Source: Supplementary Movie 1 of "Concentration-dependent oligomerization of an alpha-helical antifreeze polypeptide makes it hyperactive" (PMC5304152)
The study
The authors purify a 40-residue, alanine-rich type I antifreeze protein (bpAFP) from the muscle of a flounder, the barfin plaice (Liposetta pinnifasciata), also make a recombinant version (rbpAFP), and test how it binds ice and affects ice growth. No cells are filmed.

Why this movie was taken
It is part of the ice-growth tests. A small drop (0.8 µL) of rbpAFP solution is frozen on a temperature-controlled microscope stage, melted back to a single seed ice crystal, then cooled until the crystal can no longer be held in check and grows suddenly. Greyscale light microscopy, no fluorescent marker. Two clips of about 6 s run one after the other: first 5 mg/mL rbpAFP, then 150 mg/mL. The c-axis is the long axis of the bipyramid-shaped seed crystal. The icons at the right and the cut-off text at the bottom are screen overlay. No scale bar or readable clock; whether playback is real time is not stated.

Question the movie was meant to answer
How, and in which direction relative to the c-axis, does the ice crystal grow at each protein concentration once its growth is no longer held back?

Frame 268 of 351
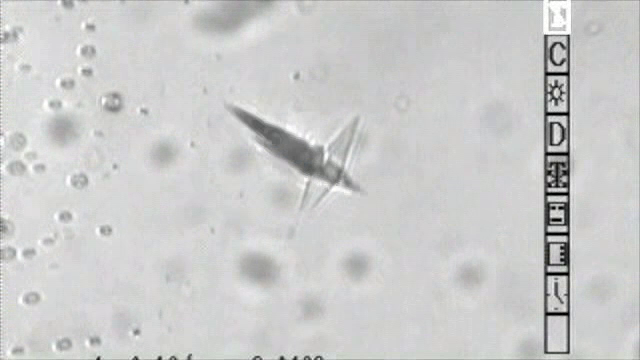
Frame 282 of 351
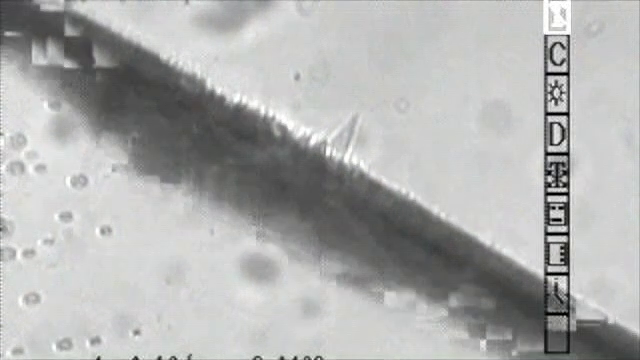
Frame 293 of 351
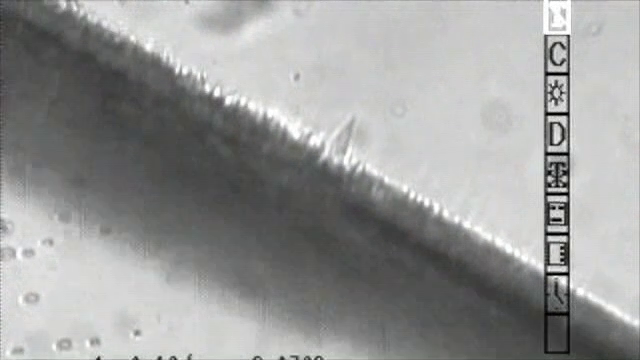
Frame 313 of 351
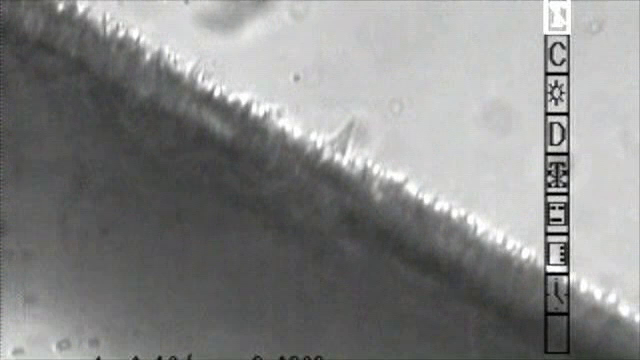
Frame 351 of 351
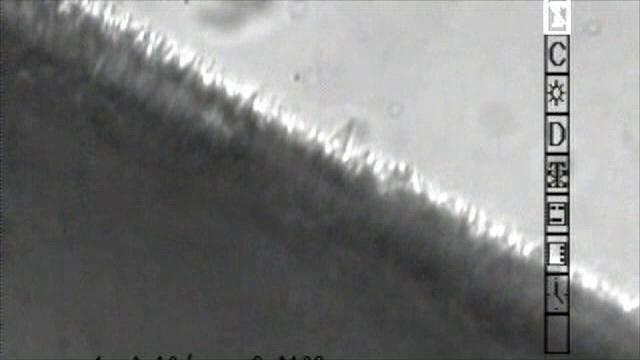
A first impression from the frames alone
A second, slow growth mode at 150 mg/mL: teeth grow roughly along c from the fast transverse ice. Seen: the straight edge left by the transverse burst develops a fine fringe that lengthens and coarsens into fewer, larger teeth, pointing roughly the same way as the pinned seed tip. Inference: c-axis growth is not abolished at high concentration. Fresh ice still extends along c as separate spicules, far more slowly than across c, so the dose may change which mode wins rather than switch one off. Tooth spacing could reflect protein rejected between teeth, heat flow, or spacing of protein-poor patches on new basal surface.

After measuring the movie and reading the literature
Burst ice sheet slowly grows a toothed fringe
In one filmed crystal in very concentrated flounder antifreeze protein, ice first shot sideways and then one edge of the new ice slowly advanced as a fringe of fine teeth pointing roughly, but not exactly, along the seed crystal's long axis.

First what is missing: this is one burst of one crystal, with one visible edge. There is no labelled protein, inactive control, intermediate dose or repeat, so the cause of the fringe and any dose-driven switch of growth mode are untested.

What is seen is real. At 150 mg/mL the burst throws a dark sheet sideways from the seed's mid-section. Its upper edge becomes toothed, first beside the seed near frame 271 and along the whole edge by 287-293. Codec damage affects frames 277-292, so I rely on 294-351. There the dark edge advances in 25 of 30 columns and retreats in 2. It moves only 4-6.5 px, against about 15 px for the bright fringe, part of which may be refraction. The sheet tips moved 31-39 px per frame, at least 100 times faster. Clear field and the 5 mg/mL needle lack comparable structure, although the needle shows other faces.

The direction is roughly along c. Of 22 teeth tracked for 20 frames or more, 19 moved within 30 degrees of the edge normal, which matches the seed axis. They show a consistent lean of about 8 degrees, with outliers to 46, and the tracers favour small tilts. Coarsening holds on the right only; on the left the count stays level or rises.

The old seed tip did not advance. That is suggestive, but it is one tip, bounded by different faces, with a 4 px apparent drop at a codec refresh, so it does not show that older surfaces are better protected.

The best reading is a fresh basal face thickening slowly as separate cells. The face identity is inferred from geometry. The main rival is a contact-line effect: the far edge is much blurrier than the toothed one, so the sheet may be tilted and the straight edge may lie along a glass or drop surface. Projected facets or side branches also remain possible.

The paper reports only the burst normal to c. Fig. 2d stops early, with faint serration that the drawing omits. Figs 1 and 3 and the supplement do not show it. The nearest paper already says that basal growth after a hyperactive burst is much slower than prism growth, and toothed fronts occur with winter flounder protein under forced freezing. What is left as new is the toothed form of that slow growth in this protein, in one event. Ten searches of open papers are a thin test of novelty.

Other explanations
1. Contact-line effect (about 25%): a tilted sheet meets a glass or drop surface and the teeth form in a film there. For: only one side shows a fringe; the upper edge is sharp (gradient about 19) and the far edge blurred (about 4, frames 293-301), as if at another depth. Against: no contact is documented and the seed tip continues past the edge. Can coexist with slow c growth. It also means the far edge's advance (about 6-7 px/frame) cannot safely be read as growth along -c.
2. Side branches or pyramidal facets in projection (about 12%). For: 51 of 74 traced teeth lean to one side, and some approach the seed's steep facet (about 76 deg). Against: medians stay near the edge normal.
3. Refraction, focus or codec artefact as the whole cause (about 3%). For: bright crest moves more than the dark edge; codec blocks before 293. Against: dark edge advances in 25 of 30 columns, drift under 0.35 px in frames 313-351, flat controls.
4. Heat flow or ordinary solute rejection sets the spacing, without specific antifreeze action. Compatible with the best explanation and not separable from it here.

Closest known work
PMC3481565 (opened; passages, figures not viewed): nearest. With hyperactive proteins ice bursts normal to c, and any growth on basal planes is considerably slower than on prism planes; Fig. 5 shows bursts viewed normal to c. Same: fast across c, slow along c. Left as new: only the visible toothed form of the slow growth, on a flounder type I protein at 150 mg/mL; passages read mention no teeth.
PMC7966756 (opened): concentration-dependent burst direction with TisAFP7, c growth less inhibited at low dose. Differs: no late fringe in passages read.
PMC4859470 (opened): serrated and comb-like ice fronts with winter flounder HPLC6 and a polypeptide, liquid between teeth. Differs: forced unidirectional freezing, up to 2 mg/mL for the polypeptide.
PMC5338005 (opened): basal faces grow in antifreeze glycoprotein at 0.13-0.73 um/s, oscillating. Differs: flat faces.
PMC4233703 (opened): hyperactive protein accumulates on basal planes over minutes to hours. Differs: no post-burst growth in passages read.
PMC9063353 (opened): growth front made of many fine needles, but THF hydrate with protein or polymer inhibitors.

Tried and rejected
General coarsening: dropped, 1 of 2 sides. Seed tip as a proof of age-dependent pinning: dropped, n = 1, unmatched face, 4 px apparent drop at a codec refresh. Growth along -c from the fast lower front: dropped, out of focus. Onset time on the right: dropped, codec refreshes at 280 and 293. Single spacing from autocorrelation on the left: weak peaks. Brightness-threshold crest on averaged profiles: jumps near frame 330 and, in the kymograph, 319-320, replaced by per-column medians. A structureless null for the tooth tracers was not run; only a synthetic-stripe check of the shear search. The search in a check returned mostly unrelated papers.

